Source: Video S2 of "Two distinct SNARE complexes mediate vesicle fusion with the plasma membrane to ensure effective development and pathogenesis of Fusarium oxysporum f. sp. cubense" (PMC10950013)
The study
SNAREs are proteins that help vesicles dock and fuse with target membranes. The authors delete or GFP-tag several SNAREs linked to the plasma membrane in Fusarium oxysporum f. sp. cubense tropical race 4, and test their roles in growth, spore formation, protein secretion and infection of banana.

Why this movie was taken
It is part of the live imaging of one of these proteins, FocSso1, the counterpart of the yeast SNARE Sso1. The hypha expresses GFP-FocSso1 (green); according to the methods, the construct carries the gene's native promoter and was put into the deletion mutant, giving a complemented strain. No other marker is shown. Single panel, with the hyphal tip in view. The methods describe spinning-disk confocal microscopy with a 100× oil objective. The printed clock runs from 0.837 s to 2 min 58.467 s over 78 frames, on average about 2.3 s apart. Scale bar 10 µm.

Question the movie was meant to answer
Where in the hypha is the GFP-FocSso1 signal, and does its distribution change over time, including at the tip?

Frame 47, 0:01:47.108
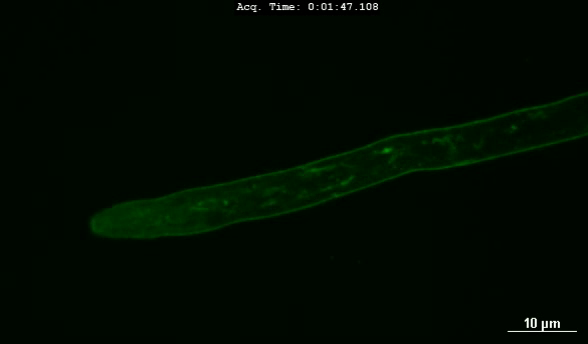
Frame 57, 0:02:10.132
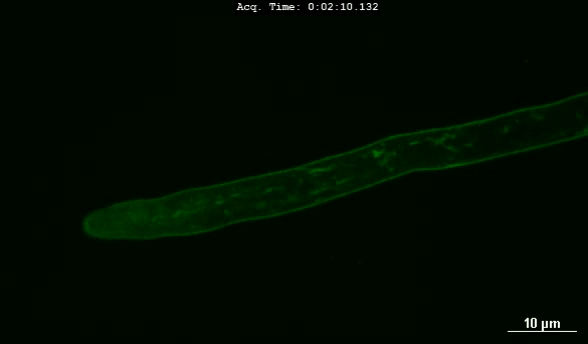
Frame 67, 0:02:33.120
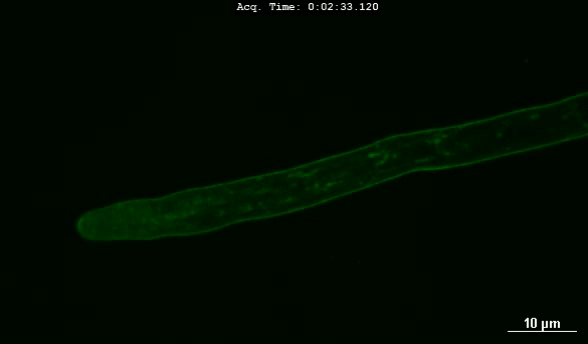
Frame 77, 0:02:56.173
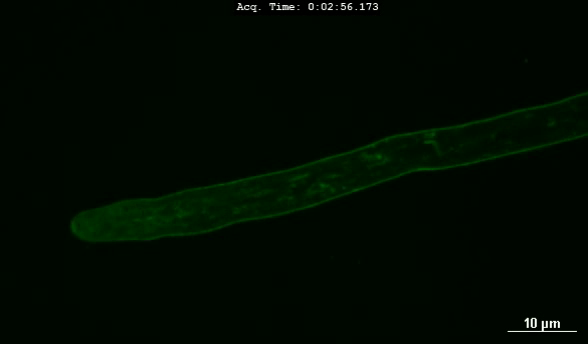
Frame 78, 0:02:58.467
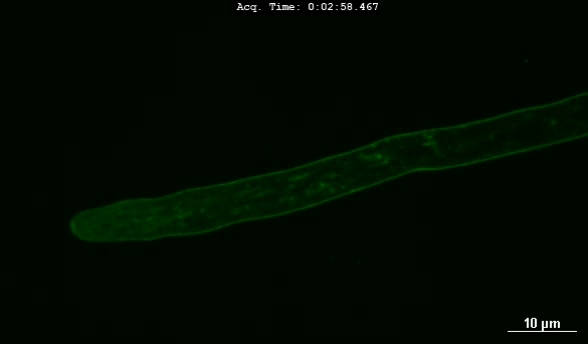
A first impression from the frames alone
FocSso1 switches from no apical cap to a modest, fluctuating apical crescent part-way through growth. Frames: the hypha elongates for about 1:40 without a visible cap. From about 1:42 a thin arc appears at the apex. It is sharpest near 1:51, weakens around 2:17-2:20, sharpens again and lasts to the end at about 20-25% above the flank rim. Established: Sso1-type syntaxins are often uniform along the plasma membrane, and as I recall some filamentous-fungal paralogues differ in apical versus subapical location. Inference: enrichment at the apex is a regulated, possibly episodic state rather than a fixed property, for example through tether recruitment or a delayed balance between delivery and endocytic removal. A focus shift at the dome is the main alternative, because the tip was soft-edged early on.

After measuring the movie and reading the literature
Tip cap emerges gradually as the cell fades
In one growing fungal thread, a membrane-fusion protein gradually comes to stand out as a bright cap at the tip, at least partly because the rest of the thread fades while the tip does not, and one movie without focus control cannot show whether the cell switches the cap on.

FocSso1 is a plasma-membrane SNARE that helps secretory vesicles fuse. The first reader saw no cap on a growing tip until about 1:42, then a fluctuating crescent, and suggested a regulated switch. No z-stack, uniform membrane marker or low-light control exists, so the cause cannot be tested here.

The late cap is real in this one tip. In 36 of 36 frames from 43 to 78 the apical rim is over 10% brighter than both the neighbouring rim and the cytoplasm. In the first four frames none qualifies: a sharp rim is visible, but mainly against a dark core. The reader's description therefore largely holds, and an earlier version of this report, which counted those frames as capped, was wrong.

The change is not cleanly a switch. Fifteen of 38 frames from 5 to 42 already qualify. Three of five fitted measures prefer a ramp; apex against its shoulder prefers a step near frame 42, and absolute apical ridge a step at frame 28. Growth does not change at that time, and no regular pulse was found.

Two ordinary effects contribute. First, fading: tip body and shank lose 30-40%, while the axial apical peak stays at 45-53 grey levels. The FocSnc1 tip, one of one, similarly keeps its cap while its body fades, with little change in edge sharpness. Bleaching with fresh apical delivery would do this, and FRAP in the paper shows apical recovery, but that mechanism is inferred. Second, focus: the apical edge is softest in frames 7-30, and blurring only the tip of late frames reproduces much of the low band ratio.

Neither is enough alone. The apical ridge rises from 40.7 in frames 18-22 to 51.3 in frames 48-56 despite fading, so fading alone fails; yet it began at 58.0. Frames 1-3 have the sharpest edge but no full cap, so focus alone fails. At matched outside glow, frames 1-3 and 48-56 agree in band ratio (1.06, 1.07) but not in peak over interior (0.99, 1.41) or over flank (1.28, 1.70). Glow beside the shank also falls, weakening it as a focus measure, and frame-to-frame changes do not correlate.

The paper already reports FocSso1 accumulating at growing tips and cites this movie. Its membrane dye is bright at the tip too. Exocyst crescents are known, and Botrytis work leaves open whether one hypha changes apical state. What remains is one time course: combined fading and focus is favoured, and true enrichment is possible.

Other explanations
1. True increase in apical enrichment, regulated or by delivery outrunning endocytosis: about 25%. For: 36 of 36 late frames vs 0 of 4 opening frames meet the cap criterion; apex/shoulder prefers a step near 42; absolute ridge rises between frames 18-22 and 48-56. Against: 15 of 38 intermediate frames already meet it; the opening absolute ridge (58.0) was no lower than late (48-51); 3 of 5 fitted measures prefer a ramp; no growth change. A regulated switch has no direct test here.
2. Focus or optical section alone: about 15%. For: band ratio vs halo r -0.83, edge width rho -0.83, tip-only blur. Against: sharp frames 1-4 lack a full cap; a rim sharpens its own edge; shank halo falls too; FocSnc1 rises without much edge change.
3. Pulsed apical secretion: below 5%; no established period.
4. Compression or saturation: compression adds blocky patches but not a lasting arc; saturation excluded in the FocSso1 hypha.

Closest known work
Nearest: PMC10950013 (opened; the source) reports FocSso1 accumulation at growing tips, from the same movie. Left over as new: only the time course, seen in one tip with unproven cause.
PMC12704382 (opened, passages): Botrytis apices with Spitzenkörper or crescent; pulses only with the former; change within one hypha left open. It follows chitin-synthase vesicles, not a t-SNARE.
PMC9882835 (opened, passages): A. nidulans tip vesicles and growth fluctuate 10-20%.
PMC3697460 (opened, passages): C. albicans exocyst crescent. PMC5133687 (opened, passages): N. crassa exocyst crescent.
PMC12069525 (opened, passages): T. reesei Sso1 as plasma-membrane marker. PMC8303533 (opened, passages): A. oryzae SNARE review.
PMC5267525, PMC9427108 (abstracts only): Sec3 binds yeast Sso2, the basis of the tether idea.

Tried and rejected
My first submission said a cap was already present in frames 1-3. The added contour test counts against that: 0 of 4 opening frames have a full cap, only a rim against a dark core; the claim is withdrawn. Also rejected: focus alone; fading alone; an abrupt switch as the description for all measures; periodic pulses; saturation. Whole-image blur of late frames was uninformative for apex/flank because both were blurred, so tip-only blur was used. Dark-core depth as a mid-plane marker did not track the cap (rho -0.22). The a check gallery was mis-cropped and redone in a check. The cap criterion's 1.1 threshold was chosen after seeing the movie.

